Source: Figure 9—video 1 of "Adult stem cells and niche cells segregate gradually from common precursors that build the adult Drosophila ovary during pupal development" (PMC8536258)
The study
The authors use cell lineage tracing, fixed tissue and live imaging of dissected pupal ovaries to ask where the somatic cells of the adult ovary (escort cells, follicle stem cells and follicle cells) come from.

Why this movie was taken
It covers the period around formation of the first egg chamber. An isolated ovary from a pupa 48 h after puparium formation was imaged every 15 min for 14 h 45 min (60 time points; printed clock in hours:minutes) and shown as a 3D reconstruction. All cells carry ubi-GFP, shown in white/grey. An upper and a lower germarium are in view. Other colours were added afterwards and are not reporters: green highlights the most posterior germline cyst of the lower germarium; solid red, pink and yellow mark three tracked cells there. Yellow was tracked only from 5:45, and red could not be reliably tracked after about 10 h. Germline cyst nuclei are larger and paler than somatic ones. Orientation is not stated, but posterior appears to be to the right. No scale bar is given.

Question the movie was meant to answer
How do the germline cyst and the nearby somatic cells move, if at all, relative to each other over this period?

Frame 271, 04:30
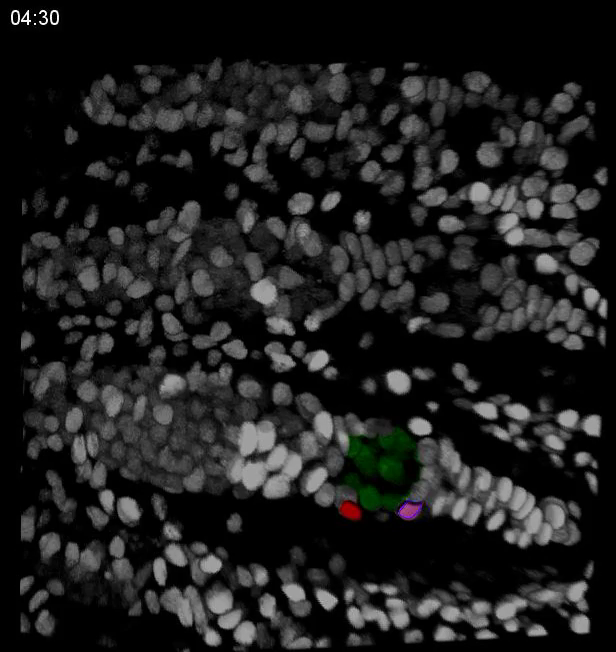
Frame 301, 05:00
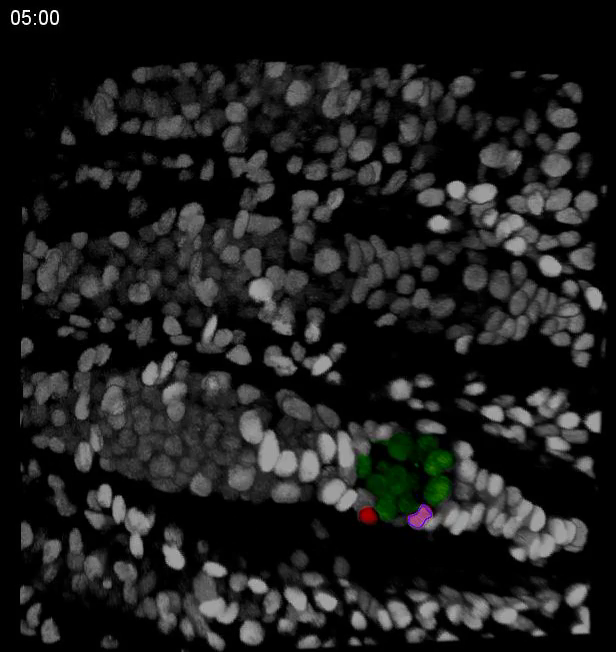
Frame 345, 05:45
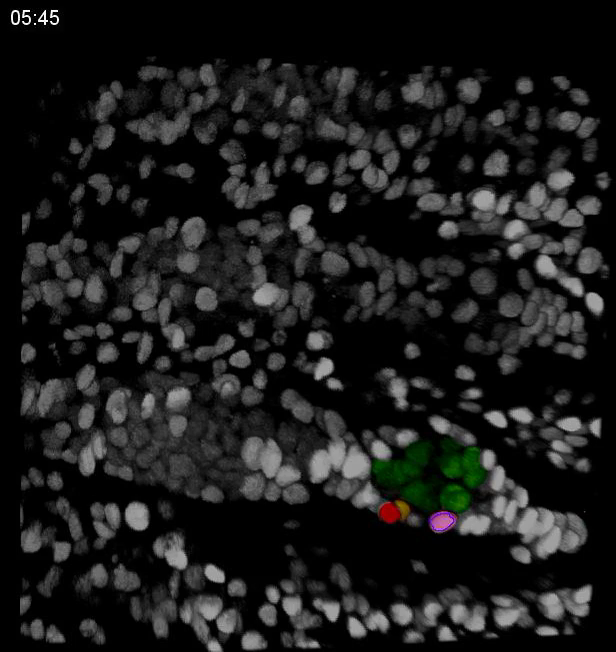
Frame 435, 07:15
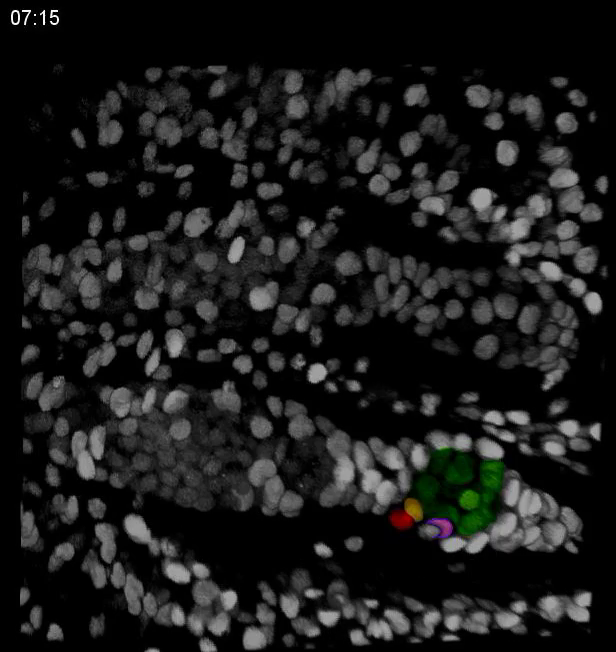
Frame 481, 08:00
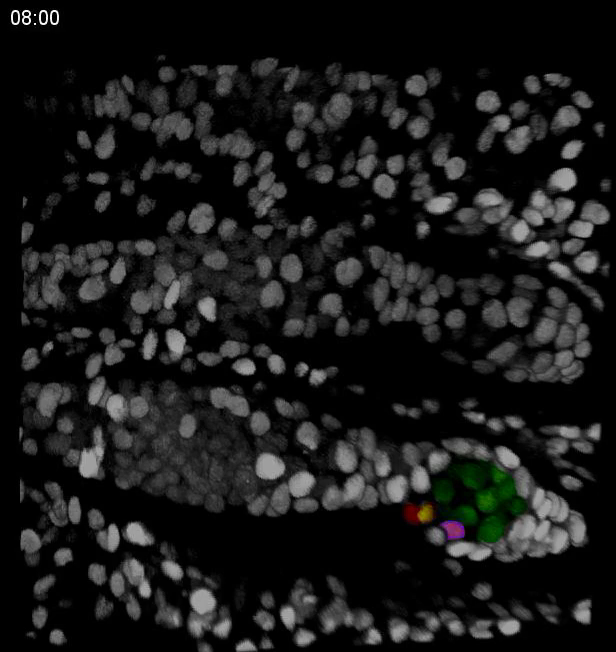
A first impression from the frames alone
The cyst passes somatic cells that began behind it, so stalk cells end up around the first chamber. Seen: pink lies at the cyst's posterior edge or corner until about 04:30, beside its anterior half by 10:45, and stays on the chamber. The tapered stalk gives way to a thin cap of nuclei around the cyst. Established: in adults, follicle cells come from stem cells anterior to the cyst. Inference: the first chamber is at least partly covered by cells that started posterior to the germline, unlike the adult route. The movement comes in episodes, most clearly 06:15-08:00 and 09:15-10:45, separated by shared travel.

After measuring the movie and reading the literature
First egg chamber coated by cells behind it
In the pupal fly ovary the first germline cluster moves backward into cells waiting behind it, and those cells end up around it as its coat; the source paper already tracked and reported this.

The key tests, marking stalk cells and staining them later, cannot be run on this movie, and none of its three coloured cells starts in the stalk. What can be checked is that the cyst passes a cell that began at its rear. That is real, and the wider inference is a main conclusion the source paper draws from the same movie.

In adult ovaries, follicle cells come from stem cells in the germarium. Here the first cyst travels backward into somatic cells already waiting. I measured painted pink against the painted cyst at 60 time points. For about 4.5 h pink stays at the rear, on average 28 px behind the cyst centre, with at most slow sliding. It then falls behind and by 10:45 is about 34 px to the anterior side. The sign reverses on three axes. The final place depends on the axis: 0.28 of cyst length along x, near the middle on the oblique axes, as the paper says. All 3 coloured cells shift the same way, and pink and red keep a similar spacing.

The claimed episodes fail. The largest shift is at 4:30-6:15, before the first claimed episode, and about 26 px of it falls in a single step when the painted outline jumps. The second episode lies within smooth movement plus jitter; the same test finds an injected 20 px step in 81% of simulations.

Companion movies supply the stalk link: 3 of 4 tracked stalk cells, in 2 ovaries, end on the chamber, and one is still in the stalk. The authors counted 32 to 13 cells behind the cyst in one ovary. Not all neighbours join: several anterior ones are left in the secondary crown. Earlier, at 36 h, four crown cells keep their place; at 40 h, red clone cells move along the cyst. Clones sharing basal stalk and egg chamber 4 agree. Marker identity was inferred from fixed images, and what drives the sliding is untested.

The text states each element, Figure 9 and its supplements show the tracks, and the Figure 5 model draws it. Two 2026 papers restate or cite it; one notes that stalk cells sometimes join the chamber in adults too.

Verdict: sound and already reported. What remains is a delay before fast sliding, from one cell in one ovary with hand-painted outlines.

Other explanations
1. Projection, bending or rotation makes an apparent reversal. For: 2D view of a reconstruction, oblique path, final position depends on axis. Against: sign reverses on three axes and authors' z-slices agree. About 3%.
2. The cyst only enlarges under static neighbours. For: half-length rises from about 28 to 40-50 px. Against: cyst centre moves about 250 px and pink crosses most of its length (1.05 to -0.04). About 2% as sole cause.
3. Stalk cells die or leave posteriorly. For: uncoloured stalk cells were not followed and the field edge is close; 1 of 4 tracked stalk cells had not joined. Against: 3 of 4 joined. Under 2% as the main account.
4. Hand-colouring error: residual jitter 7.5 px and one 40 px outline jump; it distorts timing but is too small for a reversal of about 60 px.
5. Episodic movement: not distinguished from smooth movement.

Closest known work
Nearest: PMC8536258 (source, opened): same movie, same cells, same conclusion. Left over: only the time course.
PMC13291918 (Genetics 2026, passages opened): restates that the cyst enters EGC and basal stalk while those cells move anteriorly along it into a monolayer, and that this differs from adults; adds signalling genetics.
PMC13535104 (Development 2026, passages opened): cites this basal stalk contribution and suggests it for posterior clone patches; says stalk-to-body movement sometimes occurs in adults too (citing Nystul and Spradling 2010, not opened), which softens 'unlike adults'.
PMC7000915 (search result only): lead, not opened.

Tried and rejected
Two-episode movement: window slopes and AIC against a smooth sigmoid, no support, with an injected-step control. Axis dependence: reversal kept on three axes, final position not. Pure cyst growth: rejected. Straight-line sliding from 0:00: rejected on AIC in favour of a delay on 6 of 6 measures, for pink only. Not attempted: tracking uncoloured stalk nuclei in the projection (15-min steps); measuring the upper germarium.

